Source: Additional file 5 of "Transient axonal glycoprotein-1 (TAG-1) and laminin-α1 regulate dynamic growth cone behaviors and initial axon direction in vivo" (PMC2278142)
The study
The authors film the first axons to grow in the midbrain of living zebrafish embryos, those of the nucleus of the medial longitudinal fascicle (nucMLF), and test the roles of TAG-1, a cell adhesion molecule on axons, and laminin-α1, a component of the extracellular matrix.

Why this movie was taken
It is one of the TAG-1 knockdown recordings. The Tg(pitx2c:gfp) embryo was injected at the 1-4 cell stage with a morpholino that blocks TAG-1 translation. GFP (white on black) fills the nucMLF neurons, cell bodies and axons; it does not report TAG-1 itself. The yolk was removed and the embryo filmed from the ventral side by epifluorescence with a 60× objective. Single panel; anterior is left, ventral midline is up, so caudal is right. The excerpt begins at 17 hours post fertilization; one image per minute, about 332 distinct frames (many frames in the file are repeats). No clock or scale bar is visible in the supplied frames.

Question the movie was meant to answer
When TAG-1 is reduced, how do nucMLF axons and their growth cones grow and behave in relation to their cell bodies, neighbouring axons and surrounding tissue?

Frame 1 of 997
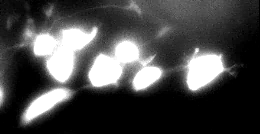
The nucMLF neurons, among the first in the midbrain to grow axons, are at the start of outgrowth here. Normally, each cell body sends out a growth cone that probes with filopodia, and the axons run caudally and ipsilaterally toward the hindbrain as the medial longitudinal fascicle, with later axons able to follow earlier ones. Growth cones read adhesion on two kinds of surface: neighbouring cells and axons, where TAG-1 can act by binding itself or other partners [PMC3528781], and matrix, where laminin-α1 is a component. In this embryo TAG-1 translation is blocked, so the test is whether axons still choose a direction, extend steadily, and leave cell bodies and neighbours normally.

At 17 hpf the GFP-filled somata lie in a loose rostrocaudal series, most with only short processes. The caudal-most neuron has a fine, branched caudal tip, probably a young growth cone, and a thin protrusion ending in a bright knob stands at its medial, rostral edge. In the rostral cluster, one cell tapers into a stout process pointing caudally and medially. Nearer the midline, a faint thin axon ends caudally in a spread growth cone, and a second faint tip lies caudal and medial to the round soma, so some outgrowth is under way. A short spiky process also stands between the round soma and the small soma caudal to it. A faint process points rostrally, but its owner is unclear. Saturated somata hide contacts over them, and one frame cannot show whether any of this is abnormal.

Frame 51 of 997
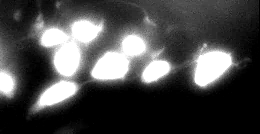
The growth cone near the midline turns while the round soma sends out a thin process of its own. About 17 minutes ago the midline-side axon ran caudally and ended in a spread tip; the tip then stretched and bent laterally, away from the midline and back toward the round soma, and now sits about a soma diameter further laterally, even after allowing for the whole field's drift caudally and medially. The growth cone probably shifted its adhesions and actin-driven protrusion to one side. Turning can be ordinary exploration, so this is not yet a TAG-1 effect.

The second faint tip resolves during the interval into a thin process arching caudally from the round soma to a small bright tip. It dims in the last minute as the focal plane changes, so its loss from view is not evidence of retraction.

The caudal-most neuron's filopodia fork, curl into a loop and fade without lengthening its process, so they probe without lasting advance. Its medial knob also persists unchanged. In the rostral cluster, the somata look less tightly packed, with narrow bridges still joining them, and the most lateral neuron's rostral end thins into a dim taper. These could be cell-shape changes or slight rotation and refocusing; no detachment is visible.

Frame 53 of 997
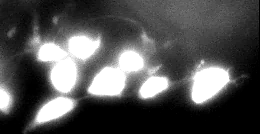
The neurons hold their arrangement over this interval of about a minute, and only their finest protrusions remodel. All the cell bodies move laterally together by about two-thirds of a soma diameter with their spacing kept. A step this fast and uniform is a shift of the field, not migration or detachment.

The shift exposes more of the midline-side axon: it runs caudally in a shallow arc past the rostral cluster, then bends sharply laterally into its growth cone, which supports the earlier reading of a turn. Its rostral origin still fades out, so the parent cell is unknown. The growth cone keeps its place relative to the round soma, with a faint veil spreading laterally from it; focus could contribute to that.

At the caudal-most neuron, the looped filopodia have opened into a straighter fork with little net advance, probably through rapid actin turnover. The medial knob persists. Nothing here yet separates TAG-1 loss from ordinary exploration.

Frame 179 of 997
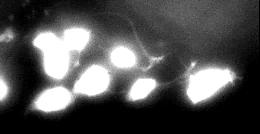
The midline-side growth cone resumes its advance over about 42 minutes, then redirects caudally. It first keeps moving laterally past the round soma, reaching the small spiky process that has stood beside the next caudal soma since the start; the two then look continuous. It has probably met this neighbour's protrusion, although projection cannot prove contact. Its own spread tip now points caudally, while the thin branch left on its lateral side lies where the spiky process was. The axon behind is longer and straighter, so the turn did not stop growth. The round soma's early thin process is no longer visible; only a dim spot remains caudal to the growth cone.

The caudal-most neuron draws out its caudal end but fans and shortens its filopodia, still without an axon. The knob on its medial side now seems continuous with the thin process from the soma rostral to it, so it may be that cell's tip.

The lateral neuron shortens its rostral taper and rounds up, while the large soma beside the round one moves away from it and toward the lateral neuron. A rostral-cluster cell loses its caudomedial spike as a faint lateral process appears. None of this can be assigned to TAG-1 loss from one embryo.

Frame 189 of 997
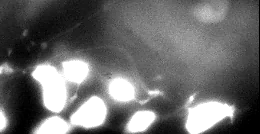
Over about three minutes the neurons keep their arrangement while their growing tips remodel. All the somata shift laterally together, by about one soma diameter, between two successive views. That is a shift of the field, not migration.

The midline-side growth cone stays beside the round soma with little net advance. Its caudal tip has consolidated into a single blunt bar. The thin process on its lateral side, probably a neighbour's, persists and still meets it in projection, so the growth cone is probably resting on or beside that process before moving on. Its axon looks fainter, more likely from focus or added background than from retraction.

In the rostral cluster, the faint lateral process is now a clearer thin stalk with a small swollen tip, slightly longer and slanting rostrally, possibly a young growth cone. The caudal-most neuron's filopodia swing from caudal to lateral without building an axon.

The shift also exposes a faint straight process running caudally and medially near the midline; its parent cell and direction of growth are unknown.

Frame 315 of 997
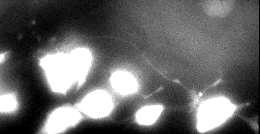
The midline-side growth cone is captured by a neighbour's process after a single filopodium reaches it, and the caudal-most neuron has begun its own axon. Early in these 42 minutes a new thin branch grows caudally and medially from the knob at the caudal-most soma, to about one soma diameter, before the growth cone arrives. Meanwhile the growth cone leaves the spiky process by the round soma and advances caudally, veering medially with a narrow tip. At about 93 minutes a fine filopodium from its lateral side bridges to the knob; within about 6 to 8 minutes the bridge thickens into the main path and the medial tip dwindles to a spike. Such a switch is expected when a filopodium adheres, pulls, and draws actin and microtubules toward the contact, though projection cannot prove touching. Growth cones can therefore still steer onto a neighbour's process with TAG-1 reduced.

The caudal-most neuron's filopodia first gather into a broad growth cone, which then draws out a thin shaft caudally and laterally, leaving a short stub beside it.

In the rostral cluster, two somata now overlap and the lateral stalk is shortened or hidden, while the large soma closes up to the round one. Whether axons stay with neighbours once they meet remains open.

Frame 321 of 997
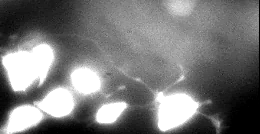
The midline-side growth cone stays against the knob at the caudal-most soma and reorganises over about two minutes, with little net advance. Its diffuse veil closes in on the knob until the two can no longer be told apart, probably as the lamella draws in, although the scene is also brighter. The thin medial-caudal branch beyond the knob keeps its length, but its end now carries a clearer fine extension bent toward the midline. That branch was already there before this growth cone arrived, so it probably belongs to the neighbour that owns the knob and offers the growth cone a track to follow.

The whole field shifts rostrally by about a soma diameter with spacing kept, so the somata are not migrating. This exposes more of the caudal-most neuron's axon: a short shaft running caudally, with a growth cone turned sharply laterally. Most of that is newly in view rather than newly grown. A faint strand also runs from the small neighbouring soma toward the knob, which fits that cell being the knob's owner, but continuity cannot be confirmed in projection.

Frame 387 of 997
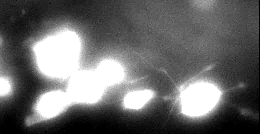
Over about 22 minutes the midline-side growth cone stays at the knob by the caudal-most soma and keeps sampling around it. The bright mass there loosens in the second half as fine filopodia fan laterally along the soma's rostral face, probably adhesive probing, though projection cannot prove contact. The medial-caudal branch beyond the knob loses its midline-bent hook early, then straightens and lengthens slightly with a swollen tip, so the neighbour's process is still growing while this growth cone is not.

The caudal-most neuron extends a second caudal process, roughly doubling it to a knobbed tip, so it has not settled on one outgrowth. Its axon's growth cone contracts, respreads laterally, then straightens caudolaterally toward the view's edge, a pause and reorientation more than steady advance.

The thin branch near the round soma now appears to arise from that soma, supporting the view that it belongs to another cell.

The rostral neurons close slightly on the caudal-most one and lose their notches, but glare and softer focus exaggerate this merging. Lingering at a neighbour's process cannot be assigned to TAG-1 loss from one axon.

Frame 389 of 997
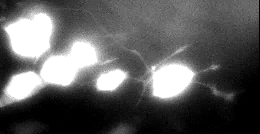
The neurons hold their arrangement over these one or two minutes, and the caudal-most cell keeps both caudal outgrowths. All somata move rostrally and medially together by about a soma diameter with spacing kept, so this is a shift of the field, not migration. Focus is also sharper.

The shift brings the whole end of the caudal-most neuron's axon into view: a thin shaft leads caudolaterally through a swelling into a broad, irregular growth cone, the form expected of one still exploring. Most of this is newly exposed rather than newly grown. Its second process keeps its length and knobbed tip.

The midline-side axon still arcs to the soma's rostral face, where a curved filopodium, now clearer, reaches laterally, so probing there persists without net advance.

A gap reappears between the rostral cluster and the soma next to it, so that part of the closing at frame 387 was glare and defocus. The round soma still overlaps its large neighbour, so those two have probably drawn together somewhat.

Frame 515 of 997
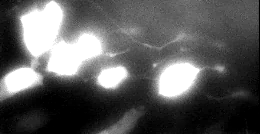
The midline-side axon first follows the neighbour's branch, then peels off it and away from the caudal-most soma, about an hour after reaching this spot. Over about 42 minutes its lateral filopodia withdraw. Bright protrusions then push from the knob along the soma's medial face, in line with the branch, so the growth cone probably advances on it for some minutes. At about 150 minutes a new filopodium rises medially from there; within a few minutes it carries a spread growth cone, and the axon's bend lifts off the soma. A short lateral stalk re-forms more than once before the axon straightens into a shallow curve, probably because tension along it overcomes weakening adhesion. The knob stays behind where it stood before this axon arrived, and faint remnants of the old branch persist lateral to the new growth cone, so axon and branch are separate. Leaving the track fits weak axon-to-axon adhesion, but a single case cannot show it. A faint spread patch farther rostrally may be a second growth cone.

The caudal-most neuron's axon gathers its growth cone, lengthens caudolaterally, then swings caudally; its second process barely grows.

Rostrally, the merged cluster tapers and extends a stalk that appears to reach the lateral neuron, while a gap opens between that neuron and the adjacent soma.

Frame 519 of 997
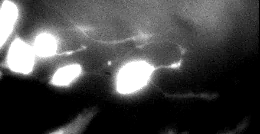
The midline-side axon now shows a spread growth cone medial to the caudal-most soma, and the axon reaches it in a smooth shallow curve, as expected once it no longer bends onto that soma.

The caudal-most neuron's second process keeps its length and bright knob, but a fine strand now runs medially from the knob and hooks rostrally toward the midline-side axon. Faint spots lay along this arc at frame 515, so sharper focus reveals at least part of it. The strand could be a filopodium from the knob or a neighbour's branch touching it; continuity in projection does not prove adhesion. This neuron's axon looks straighter and runs caudally to a blunt tip, with more of it exposed.

All the somata shift rostrally together by more than a soma diameter in a minute or two, so they are not migrating. The bright knob on the rostral side of the caudal-most soma keeps its place, now apart from the midline-side axon. None of this yet reveals a TAG-1 effect.

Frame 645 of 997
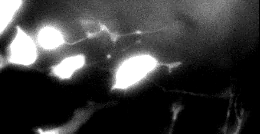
Two growth cones meet neighbouring axons in these 42 minutes, and neither contact lasts. The round soma's axon closes most of the gap to the midline-side axon within about 8 minutes, then probes rather than joins. It nears a knot that brightens there at the edge of the suspected second growth cone. A bridge between tip and knot appears and fades several times, at about 181 to 188, 192, 200 and 213 to 215 minutes, with clear gaps between. Projection cannot prove adhesion, but repeated touch-and-release fits weak axon-to-axon adhesion as well as ordinary exploration. The knot itself sends a spread end caudally along the leading shaft.

Caudally, a growth cone from a GFP-filled process of unknown origin enters from the lateral side. Its fine fingers reach the caudal-most neuron's axon at about 191 to 199 minutes, then thin and draw back, leaving a gap. A dim spread end on this axon reaches the view's edge; the second process stalls and forks, and the hooked strand disappears early.

The midline-side axon's tip advances caudally and medially by roughly a soma diameter, then thins and fades, perhaps leaving focus. The soma beside the round one draws to a medial point while a gap opens between them, suggesting loosening contact.

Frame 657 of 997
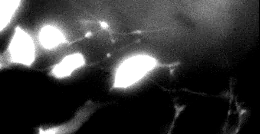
The round soma's axon again loses its visible link to the midline-side axon, as it has several times since first nearing it. The bridge to the knot lasts about two more minutes, then fades as the tip gathers into a compact bulb, leaving a dim gap. The shaft hardly shortens, so the tip has probably drawn in its lamella or filopodia rather than retracted its axon.

The knot compacts too, and its spread caudal end thins to a filament that turns laterally off the shaft, while the leading axon keeps its course. Loss of TAG-1 could make axon-to-axon adhesion short-lived, but growth cones also normally touch and release, so this cannot decide it.

The round soma tapers further into its axon base, possibly from tension or cytoplasm entering the axon, though glare may add to it. The caudal-most neuron's forked second process lengthens its lateral prong slightly without net advance, and the lateral growth cone pushes fine filopodia back toward this neuron's axon.

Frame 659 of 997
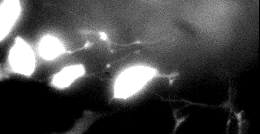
The neurons keep their arrangement over this minute or so, while the two growing tips near the midline remodel without net advance. All the somata shift laterally together by less than half a soma diameter with spacing kept, so the field has moved rather than the cells.

The round soma's axon holds its length, but its compact bulb opens into a small tip with short spikes toward the knot. It is probably probing again after the brief contact, although the dim gap gives no clear sign that the link has re-formed. The knot loosens slightly and keeps its lateral filament, and the leading axon now shows more clearly as a shallow curve caudal to it.

The round soma's axon now leaves as a thin shaft with a small bead at its base, so the increased taper I reported at frame 657 was at least partly glare and focus. The caudal-most neuron's forked second process is unchanged. Nothing here further tests the effect of TAG-1 loss.

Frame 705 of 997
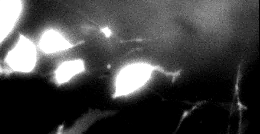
The round soma's axon loses its growth cone and partly shortens, while caudally another growth cone turns to run along a neighbour's axon. Over about 15 minutes the round soma's tip first sends a short spike medially, away from the knot, then shrinks to a bare point and draws back slightly as the soma tapers into the axon base. The free shaft roughly halves, but mostly because the soma's leading side advances into it. The trailing side hardly moves, so cytoplasm is probably being pulled into the axon under tension; unlike the taper at frame 657, this one builds progressively. The gap to the knot widens by about half.

The knot compacts and its lateral filament disappears. The axon beyond it fades in part, perhaps from focus.

The lateral growth cone touches the caudal-most neuron's axon with filopodia, swings its tip caudally, and in the last two minutes lies along the shaft as a bright overlapping process. This is what following an axon should look like, so reduced TAG-1 has not visibly abolished it, although overlap in projection is not proof. Farther caudally, other spiky processes of unknown origin extend medially by about a soma diameter. The caudal-most neuron stretches its forked second process slightly while its own axon dims. Lost re-contact at the round soma fits weaker adhesion, but also ordinary retraction.

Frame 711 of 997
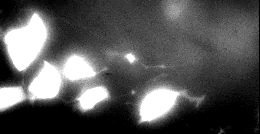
The neurons hold their arrangement over these two minutes or so, and the recent separation between the two axons persists. All the somata, the knot and the axon tips move caudally and laterally together by about one soma diameter with spacing kept, so the field has moved rather than the cells.

The round soma's axon remains a short, bare spike across an unchanged gap from the compact knot, so contact has not resumed. Focus passed briefly through another depth, where the dim patch rostral to the knot became a thick bright body tapering toward the round soma, with a strand leading caudally. The suspected second growth cone therefore lies mostly at a different depth from the round soma's axon, and some of their earlier meeting may have been overlap in projection. A small looped tip also appeared caudal to it, roughly along the leading axon's course, and could be that axon's growth cone.

The caudal-most neuron's forked second process keeps its length. Its axon can no longer be made out, though the lateral growth cone that lay along it still shows at the edge of view.

The shift brings the rostral cluster back into view. It has a medial point, and a faint strand bridges its tapered lateral end and the lateral neuron, so these cells remain linked in projection. None of this is specific to TAG-1 loss.

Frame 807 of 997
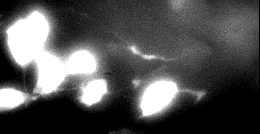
The knot on the midline-side axon resumes caudal growth, while the round soma loses its visible axon. Over about 32 minutes, the knot first puts out short rostral spikes and stays put. In the last third it lengthens caudally, ending as a wavy swelling continuous in projection with the leading axon. This fits a follower growth cone re-extending along an earlier axon, although cytoplasm moving within one axon remains possible. A faint thread rostral and medial to it may be its parent shaft.

The round soma's spike shortens early and disappears as that soma rounds up, probably through retraction and released tension, though focus may hide a remnant.

The soma between the lateral neuron and the round one stretches medially until it meets the rostral cluster in projection. Glare exaggerates the merging, but its approach is progressive. Its lateral side pulls back, leaving a wider gap crossed by thin bridges to the lateral neuron.

The long-lived knob beside the caudal-most soma swells from a dot into a small lobed tip with fine strands near it, so its owner is probably growing again. The caudal-most neuron's second process straightens and compacts its fork without net advance. Reduced TAG-1 does not visibly prevent renewed extension.

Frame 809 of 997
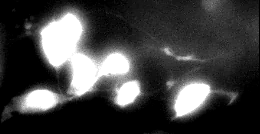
The neurons hold their arrangement over this minute or so, with no measurable growth or retraction. All the somata, the knot and the caudal-most neuron's second process move caudally together by about a soma diameter with spacing kept, so the field has shifted rather than the cells.

The view now takes in the whole lateral neuron. A broad, dim, sheet-like process extends rostrally and laterally from it, away from the usual caudal course, while its caudal side still tapers into a thin bridge to the next soma. The sheet was outside the previous view, so it is newly exposed, not newly grown; it could be a spread protrusion or a rostral process like the taper seen early on.

The faint thread behind the knot can now be followed much farther rostrally and medially, strengthening the reading that it is the parent shaft, though not identifying its cell. The knot's wavy caudal end keeps its length. The rostral somata meet at narrow junctions, confirming that glare exaggerated their merging. Nothing here further tests TAG-1 loss.

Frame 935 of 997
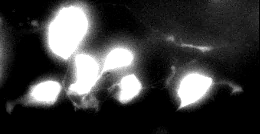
A new lamellar protrusion spreads along the lateral side of the bean-shaped soma beside the lateral neuron, the clearest growth here. Over about 42 minutes it starts as small spikes at this soma's junction with the lateral neuron, then widens caudally into a lacy, ruffling sheet edged with filopodia, probably through branched actin. Meanwhile the lateral neuron's caudal taper disappears and its rostral sheet narrows. The new sheet could be a growth cone sent caudally by the lateral neuron or an outgrowth of the bean-shaped soma, because thin strands cross between them.

The knob by the caudal-most soma elongates medially, and a faint thread now links its lateral end to the small neighbouring soma. This strengthens the reading that it is that cell's growth cone, stalled beside the caudal-most soma since the start.

On the midline-side axon, the swelling shifts caudally early, then thins away from the rostral bead with little tip advance. The round soma draws out a tapered rostrolateral tail. Reduced TAG-1 still permits vigorous protrusion around somata, but normality cannot be judged.

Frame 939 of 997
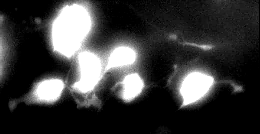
The rostral neurons keep remodelling their fine protrusions over this minute or so, without net growth. The somata, the midline-side bead and swelling, and the caudal-most neuron's second process all move slightly caudally and medially together, so the field has shifted rather than the cells.

The lacy sheet keeps about the same width but its gaps partly fill and its edge becomes more ragged, probably through rapid actin turnover. The fine filopodia reaching from it toward the small neighbouring soma become fewer or dimmer, although focus may contribute.

The lateral neuron's caudal tip now shows a clearer thin strand to the sheet's rostral corner, crossed by another running medially. This modestly favours the sheet being its growth cone, but overlap cannot establish ownership or adhesion. Nothing here further tests TAG-1 loss.

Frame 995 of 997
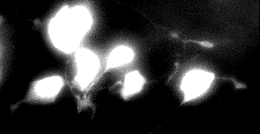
The rostral neurons draw their lacy sheet in over about 19 minutes, mostly in the last third. The sheet narrows to a compact, spiky tuft that barely extends laterally, while the bean-shaped soma loses its blunt foot and tapers toward it, probably through lamellar retraction and tension. Strands from the lateral neuron and along the round soma's tapered tail now converge on the tuft. The round soma is therefore another candidate owner, weakening my preference for the lateral neuron, whose rostral process meanwhile thins to a stalk.

On the midline-side axon, the caudal swelling compacts without clear advance. Late on, a fine lateral spur appears behind it, with faint spots leading toward the small neighbour's probable growth cone, perhaps a filopodium searching for a partner; contact is unproven.

With TAG-1 reduced, protrusion and axon initiation persist, and the midline-side axon did leave the caudal-most soma, so impaired separation from cell bodies is not shown. What has not formed in view is a lasting bundle of axons.

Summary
NucMLF neurons build axons through growth cones that probe, adhere and pull; neighbouring axons and matrix bias their direction. GFP shows this neuronal behaviour, not TAG-1.

From 17 hpf (time 0), one axon already ran caudally near the midline, and the round soma had a thin early process. The midline-side growth cone bent laterally towards the cell bodies by about 17 min. From about 65 min a branch grew from a knob, probably a neighbour's tip, beside the caudal-most soma. At about 93 min one filopodium bridged the midline-side growth cone to that knob and the growth cone re-routed onto it. It stayed, moved briefly in line with the branch, then peeled off medially from about 150 min and straightened by about 170 min. The caudal-most neuron began an axon by about 105 min, plus a short second process. Between about 181 and 217 min the round soma's new axon repeatedly touched and left a knot on the midline-side axon in projection, then withdrew and was gone by about 269 min. A growth cone of unknown origin touched the caudal-most neuron's axon at about 191 to 199 min, drew back, then lay along it by about 233 min. The knot later grew caudally. Between about 269 and 331 min a lacy sheet spread among the rostral somata and collapsed into a tuft. By the end (about 22.5 hpf) no tight fascicle had formed in view.

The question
Partly answered. With TAG-1 reduced, axons still start, mostly head caudally, and can turn onto a neighbour's process, but they wander and the contacts that can be followed to an end are given up: the midline-side axon leaves the branch (425–515) and the round soma's axon loses the knot (543–657) and disappears (absent by 807). The lateral growth cone's return along an axon (699–705) shows that following is not abolished; its outcome is out of view. Two movies of uninjected embryos from the same study give a comparison. Their axons already run from soma to soma as a caudal bundle at 17 hpf and stay together for the whole recording. A control growth cone can also stray and retract, but it then joins a neighbouring axon, so retraction alone is not the defect; failure to end up bundled is the stronger contrast. Another TAG-1 knockdown embryo also sends axons in several wrong directions. In a laminin-α1 mutant embryo, growth cones that meet axons stay with them, so losing contacts may be more particular to TAG-1. This fits weakened axon–axon adhesion with poorer directional growth. Impaired release from somata is not shown. Few embryos, field shifts, focus changes, depth and projection limit all of this, and the growth stage and magnification may differ between movies.

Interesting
1. A single lateral filopodium seems to decide where the midline-side growth cone goes (267–303): the bridge to the knob thickens while the former medial tip shrinks. Confidence is high for the sequence, moderate for true contact. Test: label the two cells in different colours, image in three dimensions with an actin or microtubule marker, and cut the filopodium by laser.

2. The round soma tapers into its failing axon (657–705), rounds up as the axon disappears (807), then forms a rostrolateral tail (935–995). It may redirect outgrowth after losing an axon. Confidence is moderate for the shape sequence, because saturation hides the soma's edge, and low for repolarisation. Test: label single cells, follow centrosome and F-actin in three dimensions, and cut the axon by laser.

3. The caudal-most neuron keeps a short second process to the end (from about 315), while its longer axon is not visible after about 705. It could be a stalled competing axon or an early dendrite; loss of the axon from view may be focus. Confidence is high that the short process persists, low about identity. Test: sparse labelling with axonal and dendritic markers, and laser removal of the axon to see whether the process takes over.

